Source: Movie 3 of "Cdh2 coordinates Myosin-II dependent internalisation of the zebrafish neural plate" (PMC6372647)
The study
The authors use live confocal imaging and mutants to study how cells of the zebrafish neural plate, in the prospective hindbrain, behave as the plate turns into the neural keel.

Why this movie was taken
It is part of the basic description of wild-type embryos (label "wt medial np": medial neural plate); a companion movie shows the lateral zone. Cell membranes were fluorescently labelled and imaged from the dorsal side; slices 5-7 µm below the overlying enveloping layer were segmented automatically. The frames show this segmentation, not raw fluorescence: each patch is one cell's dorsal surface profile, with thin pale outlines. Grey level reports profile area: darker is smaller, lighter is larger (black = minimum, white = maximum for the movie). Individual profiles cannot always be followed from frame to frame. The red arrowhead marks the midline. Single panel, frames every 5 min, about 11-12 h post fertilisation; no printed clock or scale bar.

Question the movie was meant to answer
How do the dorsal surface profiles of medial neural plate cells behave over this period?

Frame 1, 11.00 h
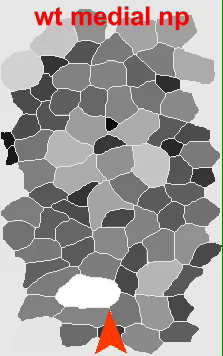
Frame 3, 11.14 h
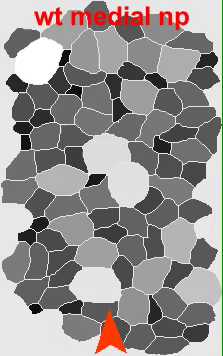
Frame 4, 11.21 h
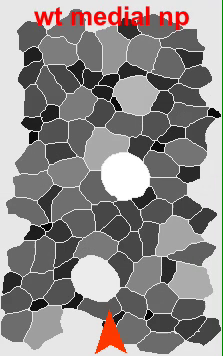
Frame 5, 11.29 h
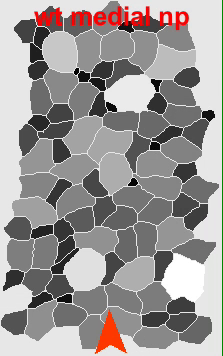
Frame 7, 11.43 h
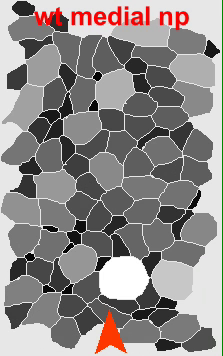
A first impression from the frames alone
Medial profile areas spread apart: many cells become tiny while the largest stay as large. Seen in frames: the early mosaic is mostly intermediate profiles, while the late one mixes many tiny profiles with broad ones. Counts in my notes give a median fall of about 36%, tiny profiles rising from 4% to 26%, and the top tenth only 9% lower. Total area is unchanged. Inference: narrowing is a cell-by-cell decision or an asynchronous cycle, not a uniform contraction of the sheet. This suits apical constriction before internalisation, but a fixed slice cannot exclude tapered cells sinking.

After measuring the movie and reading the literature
Midline cell surfaces shrink unevenly, not together
Over about an hour, many surface profiles at the middle of one fish neural plate became tiny while broad ones remained among them; the authors already describe this cell-by-cell shrinkage, so the movie adds numbers rather than a new phenomenon.

As the zebrafish neural plate folds inward, midline cells shrink the profile they show at the dorsal surface and leave it. The first reader noted that sizes spread apart: many profiles become tiny while broad ones remain. In this one movie that is confirmed. Tiny profiles rise from 1 of 65 to 28 of 100, the median falls 39%, and the top-tenth mean falls about 11%, an interval that includes no change. Absolute spread rises less clearly than relative spread (SD ratio 0.99-1.55). Grey is rescaled in each frame, so I used measured areas. The same code finds no change laterally (2 of 56 to 1 of 52 tiny) and a weak one in the cdh2 mutant. No second wild-type medial movie exists, so repetition is untested.

The interpretation holds in part. Proportional contraction of the whole sheet is disfavoured: it predicts 3% tiny profiles, and the scaled shape differs in 9 of 10 early/late frame pairs, none of 10 laterally. The spread arises within the central band too, so it is not simply large cells arriving at the sides. Of 311 profiles linked over 15 min, 129 shrank by over a fifth and 44 grew as much. That is asynchronous behaviour, though about half of profile-steps could not be linked.

A 'decision' or a 'cycle' is not shown. A simpler account, in which every profile loses a similar absolute area, is not rejected, and median loss does not vary with size. Medial-specific persistence of shrinkage is not established. 'The largest stay as large' describes the population, not the cells: only 24 of 68 tracked top-tenth profiles were still there 15 min later, though lateral cells turn over similarly. Whether the true dorsal surface constricts, or tapered cells sink through a fixed slice, cannot be tested in these pixels. Constriction is inferred from the paper's single-cell images and blebbistatin data.

The source paper already says that medial mean area falls and that this 'largely occurs on a cell by cell basis as we find small profiles surrounded by large profiles'. Fig 2c shows the mosaics and Fig 2d plots means; the figures viewed do not plot the spread. A 2025 study of the same tissue maps individual shrinking, oscillating and expanding cells, and Xenopus hinges show similar heterogeneity. What remains new is the numbers, and a tentative lead that absolute loss does not depend on size. The finding is real but ordinary here.

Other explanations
1. Every profile loses a similar absolute area, so the small tail needs no chosen class (about 40% as main contributor; not excluded). For: median loss -22, -39, -27, -31 px per step from smallest to largest class; size versus absolute loss rho 0.03, p 0.46. Subtracting one constant from frame 1 gives 10-12% tiny against 28%, but the bootstrap interval of the difference is -3 to +24 points and for p90 -20 to +337 px: not rejected. Against: individual 15-min changes range from strong shrinkage to growth.
2. Turnover of the upper tail (about 60% as contributor). For: of 68 top-tenth profiles tracked 15 min, only 24 were still in the top tenth; of 45 late ones traced back, 21 had not been there. So the 'largest' are often not the same cells. But the lateral movie turns over similarly (8 of 28 stay), so this is not medial-specific. Influx from the sides alone does not explain the broadening, since the central band shows it. Rounded, possibly dividing, cells are 0-3 of the 7-11 top-tenth profiles per frame; without them p90 still goes 1055 to 912 px.
3. Fixed slice through tapered or sinking cells, without constriction at the true surface (about 15% as main cause). Slices are 5-7 um below the EVL; untestable in these pixels. The paper's myosin, blebbistatin and single-cell images argue against it.
4. Uniform proportional contraction (under 5%): see the shape test.
5. Display scaling or segmentation artefact (under 5%): real areas measured; lateral control flat with the same code.

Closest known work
Nearest: PMC6372647 itself (opened): same tissue, same statement of cell-by-cell shrinkage among large profiles. Left as new: only the measured spread, tails, turnover and rate-versus-size numbers.
PMC12509490 (passages opened; same tissue, 2025): over about 10 min individual cells oscillate (30%), oscillate while shrinking (50%), or expand; period 2-3 min. Same mixed behaviour; no hour-long area distribution in the passages read.
PMC10733383 (passages opened; Xenopus): constricted cells interspersed with expanded ones, with greater variability of apical size at hinges, needing PCP signalling. Same broadening; different species and a folding epithelium.
PMC7846805 and PMC8284804: seen in search results only, not opened.

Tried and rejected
Grey-threshold segmentation merged cells and was replaced (then 9). First tracking failed (shifts stuck at the search limit, no track over 5 frames); overlap-based matching gave small smooth shifts, with the lateral plate drifting in the arrow's direction. First roundness test found no round cells although some are visible, so its zero is void; a replacement finds some. Two size classes: a two-component fit is favoured late (BIC 2130 versus 2145) but pools repeated cells; not claimed. Clustering of tiny profiles: none found. Constant-subtraction account: not rejected, correcting my first draft, which counted its point estimate as evidence against it. My first draft also misstated the median-ratio interval; it is 0.40-0.73.

